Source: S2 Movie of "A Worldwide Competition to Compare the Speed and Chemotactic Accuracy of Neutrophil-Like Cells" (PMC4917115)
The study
The authors race engineered Dictyostelium and human HL60 cell lines from many laboratories through identical microfluidic mazes along a chemoattractant gradient, and compare their speed and choice of path.

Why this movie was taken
It is the unmodified Dictyostelium control (wildtype axenic AX3 strain), run beside the engineered strains. Cells were developed for 5 h, then loaded in a central reservoir, from which they can enter the maze through four parallel channels (left). Maze channels are 5 µm wide and 10 µm high. Four straight 220 µm channels lead from the maze to the chemoattractant reservoir (right), whose entrance is the finish line. The chemoattractant is 100 nM cAMP; caffeine (3 mM) prevents cell-cell signalling. Grey is brightfield; red is the CellTracker Green cell dye, falsely coloured. Room temperature (22 °C). The printed clock runs 00:00 to 03:00; the caption says minutes, but 46 frames and the stated 4 min interval and 3 h race fit hours:minutes. Scale bar 100 µm.

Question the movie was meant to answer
Do unmodified Dictyostelium cells enter and cross the maze within the filmed time, and by what paths and how fast?

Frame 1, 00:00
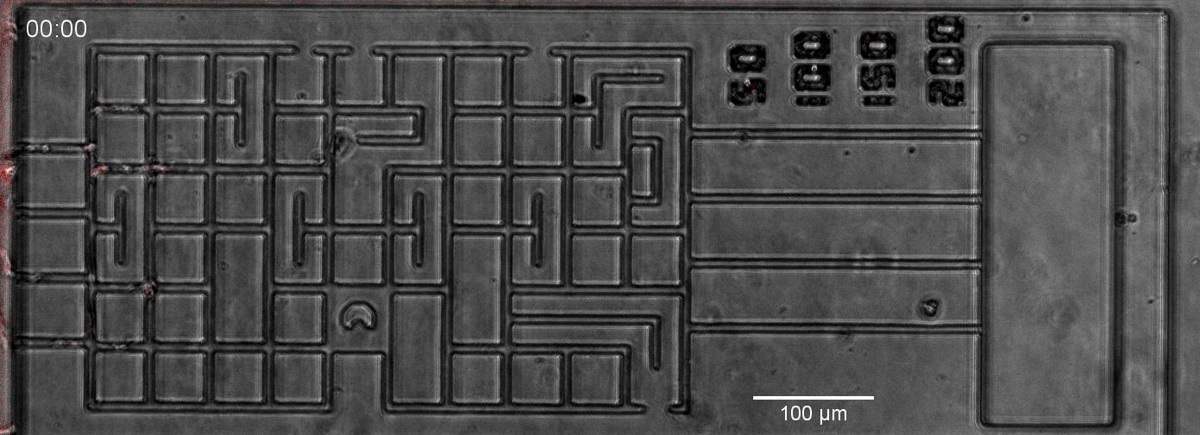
These are AX3 Dictyostelium amoebae starved for about 5 h, long enough for cells to switch on the developmental programme that equips them to chase cAMP. From other work, the receptor cAR1 reads the difference in cAMP occupancy between a cell's two ends; G-protein, Ras and PI3K signalling then drive actin polymerisation toward the higher side, while myosin II contracts the rear. Normally cells also relay cAMP to one another and stream together. Caffeine blocks that relay here, so each cell should depend mainly on the imposed gradient, although cells can also reshape it by degrading cAMP. The 5 µm channels squeeze each amoeba into an elongated plug, and every junction forces a choice of direction. The race therefore tests speed, persistence and gradient reading together.

The leading cells have already started: CellTracker-labelled amoebae occupy entry channels and the first junctions, the foremost about 60 µm into the maze, while many more line the loading reservoir. Several sit at crossings, where a cell could extend competing pseudopods, but a single frame cannot show direction or speed. No labelled cells are evident in the farther maze or the straight exit channels, so the finish line appears unreached.

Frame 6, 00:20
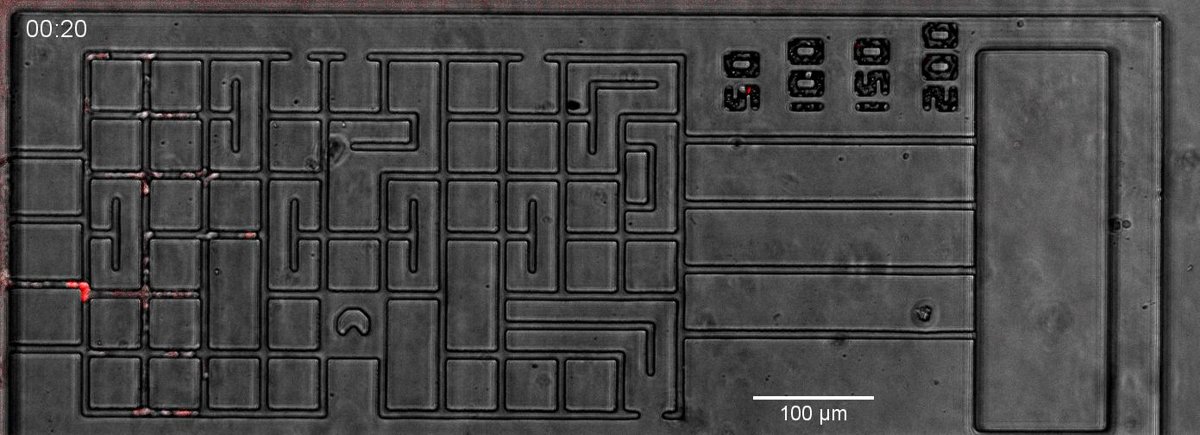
The amoebae are now migrating persistently toward the cAMP reservoir, yet they also spread through side branches. The foremost cell has advanced from about 60 to 140 µm into the maze. Between 00:12 and 00:20, what appears to be the same cell covers successive junction-to-junction stretches of roughly 40-45 µm in 4 min, about 10 µm/min. A very bright cell, or tight cell group, leaves the reservoir and crosses an entry channel even faster, roughly 15 µm/min, then bends around the first junction. Its strong CellTracker signal reports more dye, not stronger signalling.

Cells occupy nearly every row, including channels perpendicular to the imposed gradient. Successive arrivals take different branches, so route choice is not uniform. Probably the leaders' phosphodiesterase depletes cAMP locally, making untaken branches more attractive; crowding or weak directional cues could also contribute. No cells are evident in the first blind stub, and none has reached the exit channels.

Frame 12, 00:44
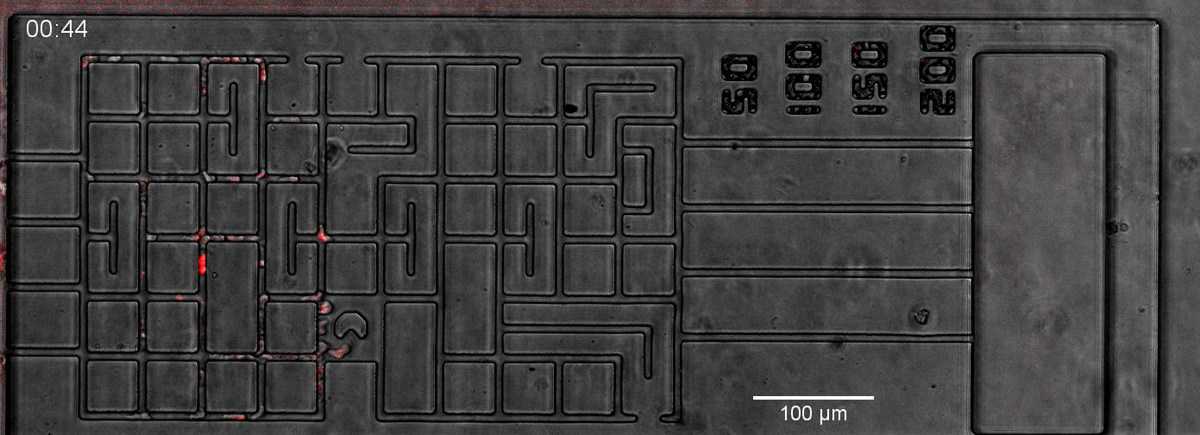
The amoebae are advancing as a band, though detours and pauses slow its front. The foremost have gone from about 140 to roughly 200-215 µm into the maze, a net 3 µm/min, while entry channels and the first columns thin out. What appears to be the earlier leader travelled faster: it turned into a perpendicular channel, then back toward the cAMP, covering about 100 µm in 16 min. Around 00:36 it and followers reached the wider space around the pillar, where they became broader and loosely clustered and gained little ground. Possibly, losing the side walls lets pseudopods compete in more directions; a weaker local gradient or crowding could also contribute. Another amoeba is passing this space by a neighbouring channel.

The very bright cell or group ran at about 10-12 µm/min, no faster than the other runners, turned into a perpendicular channel, then stayed put from about 00:36, just short of a junction where other cells gathered. Crowding, or little cAMP difference along that channel, could explain this stall. The exit channels remain empty.

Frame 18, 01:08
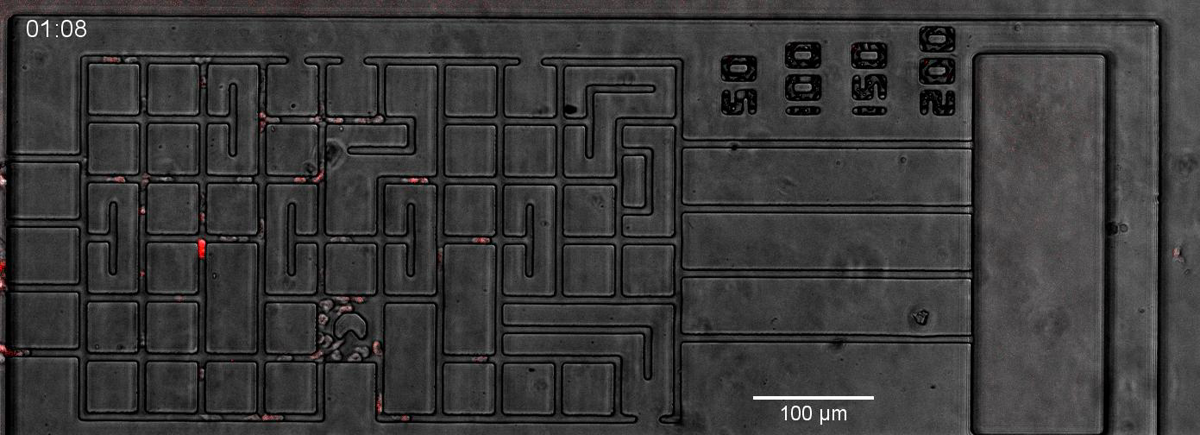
The leaders have broken out of the wider space around the pillar and resumed channel-guided migration, taking the front from about 200-215 to 330 µm into the maze, a net 5 µm/min. An amoeba that bypassed the pillar led at 00:48-00:52, then turned along a perpendicular channel and was overtaken by 00:56. Amoebae leaving the pillar reach a T-junction around 01:00 and split: some take one perpendicular arm and some the other, and by 01:08 each branch has a cell turning back toward the cAMP. Running legs remain near 8-12 µm/min, so detours and stalls, more than slower crawling, limit progress. The divergence fits local cAMP depletion by neighbours, but random pseudopod choice or mutual blocking could do the same.

A brighter CellTracker-labelled amoeba rounds the pillar and enters a side channel, while many dimmer, rounded cells accumulate behind, mostly on the upstream side. Probably the leaders leave them a shallower gradient, and open space may weaken their polarity. The very bright cell or group creeps only about 13 µm toward its junction, so it is slow rather than immobile. The exit channels remain empty.

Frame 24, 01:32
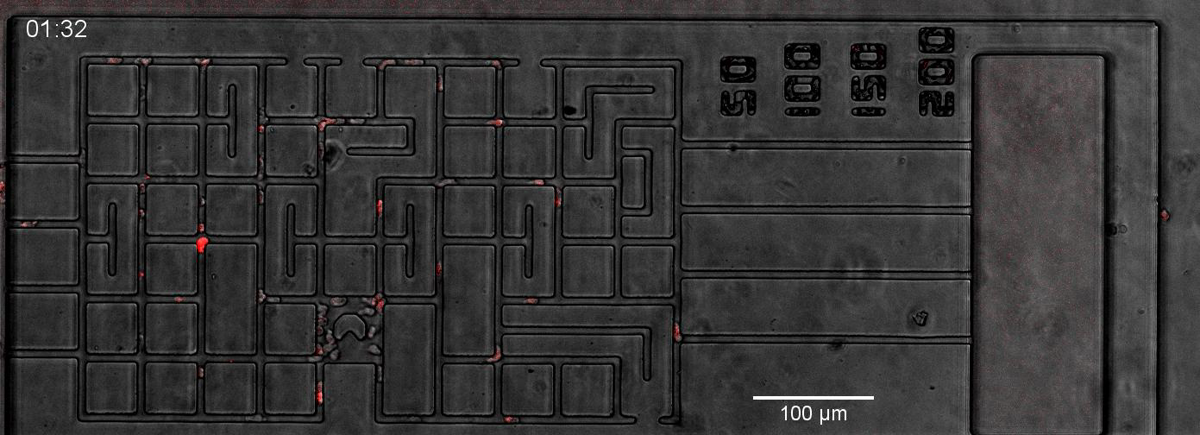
The leading amoeba has crossed the maze's full length and now sits in its last perpendicular channel, just short of an exit channel, without yet entering it. At the first branch it turned one way while its close follower turned the other. It then ran about 130 µm toward the cAMP source in 12 min, about 11 µm/min, so speed held up; the front's net rate rose to about 7 µm/min because this leg was straight. The sustained run suggests stable polarity: one actin-rich front that probably suppresses rivals while the walls steer it.

Followers remain spread over several rows, consistent with neighbours depleting cAMP, though pseudopod choice is not excluded. Amoebae still mill around the pillar, but one leaves along a channel at only 5-6 µm/min, so that crowd is delayed rather than immotile. The very bright cell or group bulges at its junction without choosing an arm. A dimmer amoeba has come down the opposite channel and, since 01:24, sits head-on across the same crossing, so mutual blocking could contribute, although both side arms look free. All exit channels remain empty.

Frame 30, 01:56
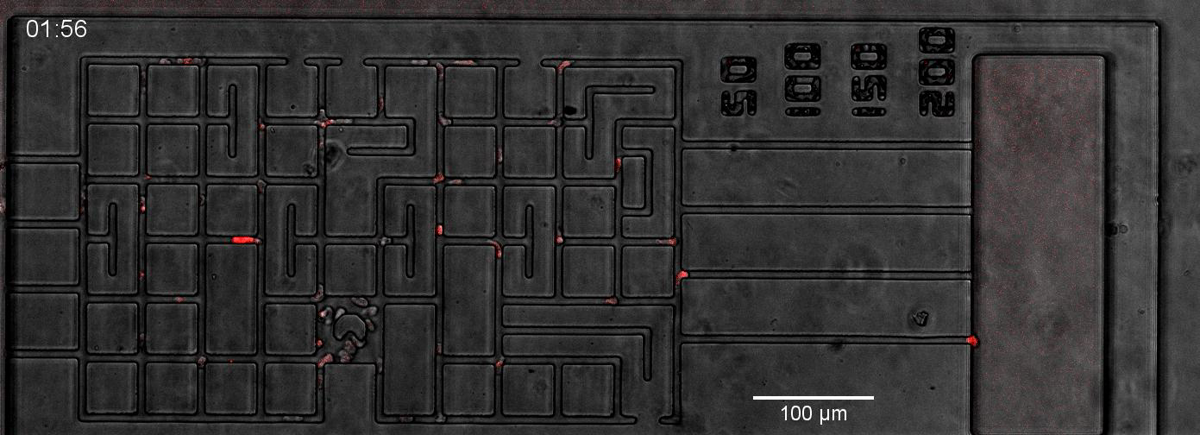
The leading AX3 amoeba has finished the race: it entered an exit channel by 01:36 and emerges at the cAMP reservoir by 01:56. Wild-type cells can therefore cross within two hours. Without junctions to offer rival directions, it ran at about 15 µm/min until 01:48, faster than its 11 µm/min in the maze, then slowed to about 8 and 5 µm/min. The slowing began inside the channel, so lost confinement cannot start it; partial receptor saturation is possible, though simulated cells still steer in an imposed 0-300 nM gradient (PMC7066204).

A second amoeba arrives by the same last row at roughly 8-11 µm/min but turns the opposite way along the last perpendicular channel, reaching a different exit entrance. Another appears to back out of a perpendicular channel by 01:52 as cells pass its far end, then continues along its own row. Near the loading side, one amoeba explores a blind stub to its end at 01:40 and is back out by 01:48, so cells can reverse from a dead end.

The very bright cell or group finally polarises: after the dimmer neighbour slips into the arm toward the cAMP at 01:40, it follows and stretches into a plug, but advances only about 2-3 µm/min, again with a small cell touching its front at 01:56. Queuing may limit it. Around the pillar, many rounded cells still shuffle.

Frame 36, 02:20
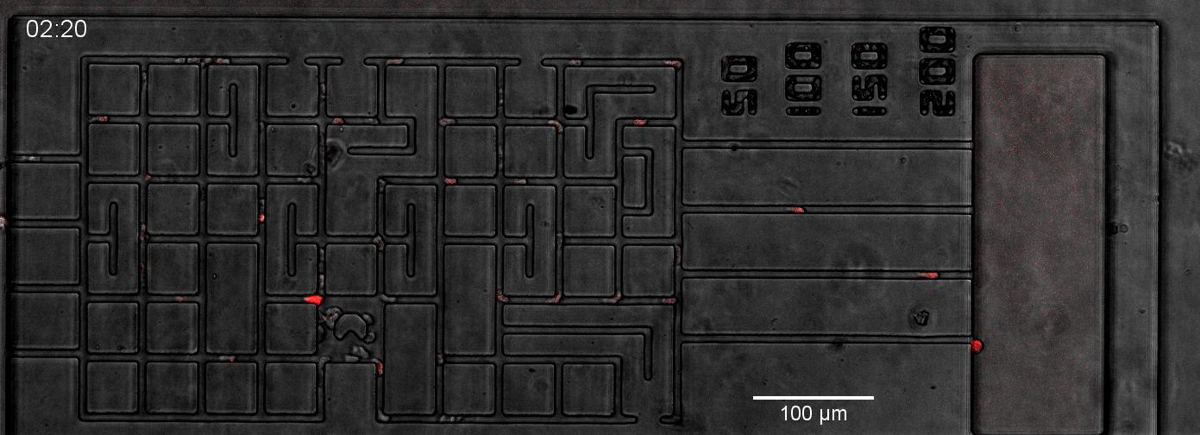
More AX3 amoebae are now converting maze success into exit runs. The second cell averages about 8-9 µm/min along its exit channel and is roughly 35 µm short of the reservoir. Its fastest stretch, about 12 µm/min, comes nearest the source, which weakens receptor saturation as a general cause of the first finisher's slowing. A third cell enters another exit channel by 02:04, but its speed fluctuates between about 1 and 11 µm/min, suggesting uneven polarity even in a straight channel. The first finisher stays rounded at the reservoir mouth; probably nearly uniform cAMP there gives it little direction.

The very bright cell or group recovers: it takes two turns and crawls about 5 µm/min to the pillar space. The small neighbour at its front no longer shows ahead at 02:00, and a similar cell sits behind it at the junction by 02:04, so release from a blocked path is plausible. At the pillar, one amoeba creeps along the edge at about 2 µm/min and reaches a side channel, while others still mill. Near the exits, several followers advance spaced along one row.

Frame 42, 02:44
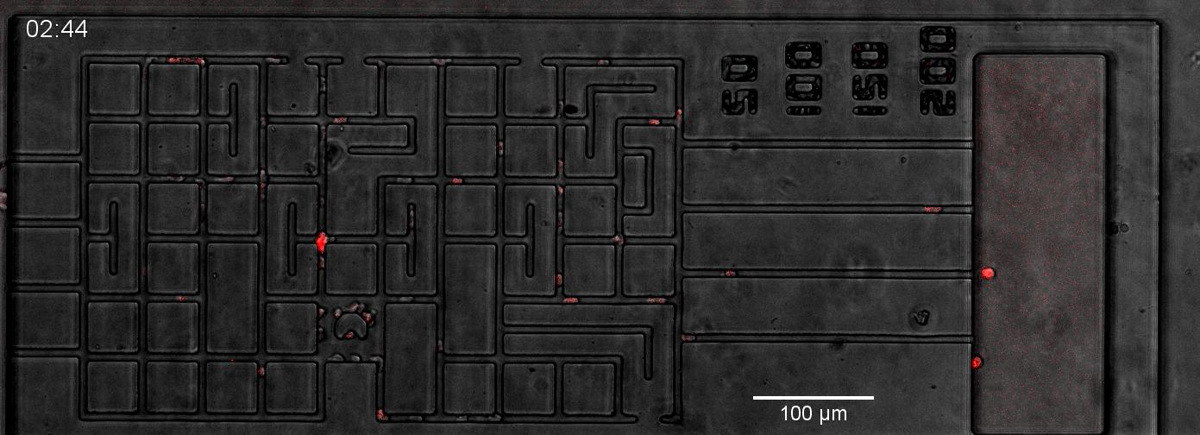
The AX3 amoebae are still crossing, but their exit speeds differ greatly. The second cell covers its last 35 µm at about 9 µm/min, reaching the reservoir by 02:24 and giving two finishers. It then rounds up and drifts only about 10 µm in 20 min, while the first moves about 14 µm along the reservoir wall. Both losing directional motion after arrival supports weak gradients and lost confinement there. The third alternates runs of 6-8 µm/min with near-pauses of 2 µm/min and remains about 35 µm short. A fourth enters the second finisher's channel around 02:28, makes about 3 µm/min until 02:40, then stops, and another reaches a different exit entrance. Probably polarity strength varies between cells, though cAMP depletion by predecessors could contribute.

The very bright cell or group only reached the pillar's edge; it now turns into a perpendicular channel behind dimmer cells, stalls at 02:36-02:40, then bulges at the next junction. A dim cell directly ahead again makes blocking a plausible cause. Just beyond the pillar, a dim amoeba turns into a blind stub from about 02:28 and moves into one arm by 02:44. Around the pillar, amoebae hug surfaces without clear net progress.

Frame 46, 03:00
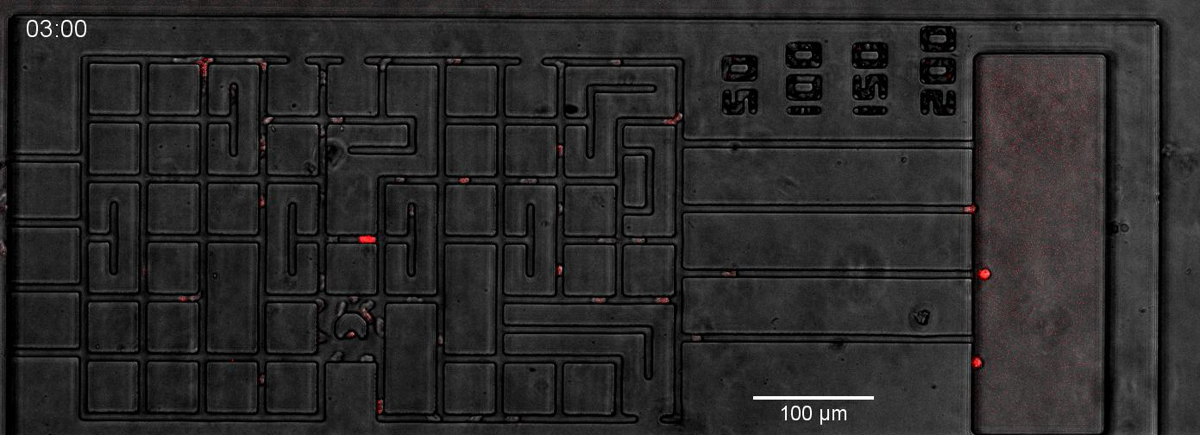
The race ends with wild-type capability shown but a slow tail of followers: two AX3 amoebae are inside the reservoir, and a third is just reaching its mouth. Its near-pauses have become a steady crawl, about 3 then 1.5-2 µm/min. The fourth slides back and forth by about 10 µm along its exit channel with no net gain, while the amoeba at another exit entrance gains only a few micrometres. Confinement alone therefore doesn't guarantee fast or persistent migration; weaker polarity or a degraded cAMP gradient could both contribute. The finishers remain rounded against the reservoir wall.

The very bright cell or group commits to the arm toward the cAMP, covering about 22 µm in 4 min, then slows to 1-1.5 µm/min as a plug. No cell is visible ahead and a dim one trails it, so blocking doesn't readily explain this slowing. The amoeba in the blind stub stays at its closed end.

Near the loading side, a labelled cell or chain shifts back and forth before bending into a perpendicular channel at 03:00, suggesting unstable polarity far from the source. The pillar crowd has thinned to roughly ten cells, which still show no clear progress as a group.

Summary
Starved AX3 amoebae crawl toward cAMP by extending actin-rich pseudopods on the side sensing more of it and contracting the rear with myosin II (known from other work). Caffeine suppresses cAMP relay, so each cell depends mainly on the gradient, probably reshaped by cAMP breakdown. Channels hold each amoeba as a plug; junctions let directions compete.

At 00:00 the foremost cells were about 60 µm into the maze. They ran at about 8-12 µm/min between junctions, but detours slowed the front, which stood at 200-215 µm by 00:44. Many amoebae then rounded up around the pillar, while leaders left, split at a T-junction and reached 330 µm by 01:08. One neared an exit by 01:32, entered by 01:36 and reached the reservoir by 01:56. A second arrived by 02:24; a third was at the mouth at 03:00. Followers remained scattered, some nearly stalled; the pillar crowd thinned from roughly 16 to ten cells but never cleared.

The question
Yes: unmodified cells enter and cross within three hours, but few finish. Two are inside the reservoir and a third is at its mouth at 03:00. Crossing is shown clearly at 01:32, 01:56, 02:24 and 03:00.

Paths are answered partly. Cells used nearly every row and many perpendicular detours. The first two finishers shared the last row but turned opposite ways, and the three front-runners used three different exit channels. Cells also entered blind stubs: one reached a closed end at 01:40 and was back out by 01:48, while another stayed at one until the end. Identities through crowded junctions are uncertain at 4 min intervals, so full routes and the share choosing the shortest path are not established.

Speed is about 8-12 µm/min in maze runs, within the 13.8 ± 5.8 µm/min reported for wild-type cells in other 5 µm wide channels (PMC7849737); the net front rate was 3-7 µm/min. Exit runs ranged from about 15 µm/min to 2 or less. This movie alone gives no ranking, but in the companion movie of the winning strain at least eight cells were in the reservoir by 02:12, against one here.

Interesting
1. Amoebae stalled and rounded up around the pillar. Losing side walls may weaken polarity, although crowding or a shallow gradient could also act. Unconfined cells elsewhere crawl toward cAMP about as fast as cells in 5 µm wide channels (PMC7849737), and most of the winning strain's pillar crowd left, so open space alone is not enough. The stall is clear; its cause is uncertain. Varying chamber width and cell number while imaging F-actin would help, but a fluorescent tracer would miss cAMP breakdown.

2. Successive cells took different branches, and late followers were often slow. Leaders may degrade cAMP, pushing followers elsewhere and leaving them weak cues; in other assays, directed leaders that break down attractant leave undirected cells behind (PMC4794234). I am moderately unsure, because random pseudopod choice and intrinsically slow cells also fit. Racing phosphodiesterase-deficient (*pdsA*-null) cells, or using the nondegradable analogue Sp-cAMPS, should reduce splitting and the slow tail if depletion matters.

3. The very bright cell or group repeatedly stalled at junctions, then ran again. A dimmer amoeba faced it or lay ahead during several stalls, so blocking probably contributed, but it also slowed once with no visible cell ahead. It could be a large or multinucleate cell, or a clump, with unstable polarity. This is one case, so confidence is low. Nuclear and membrane labels, plus a Ras-activity reporter, would test it.

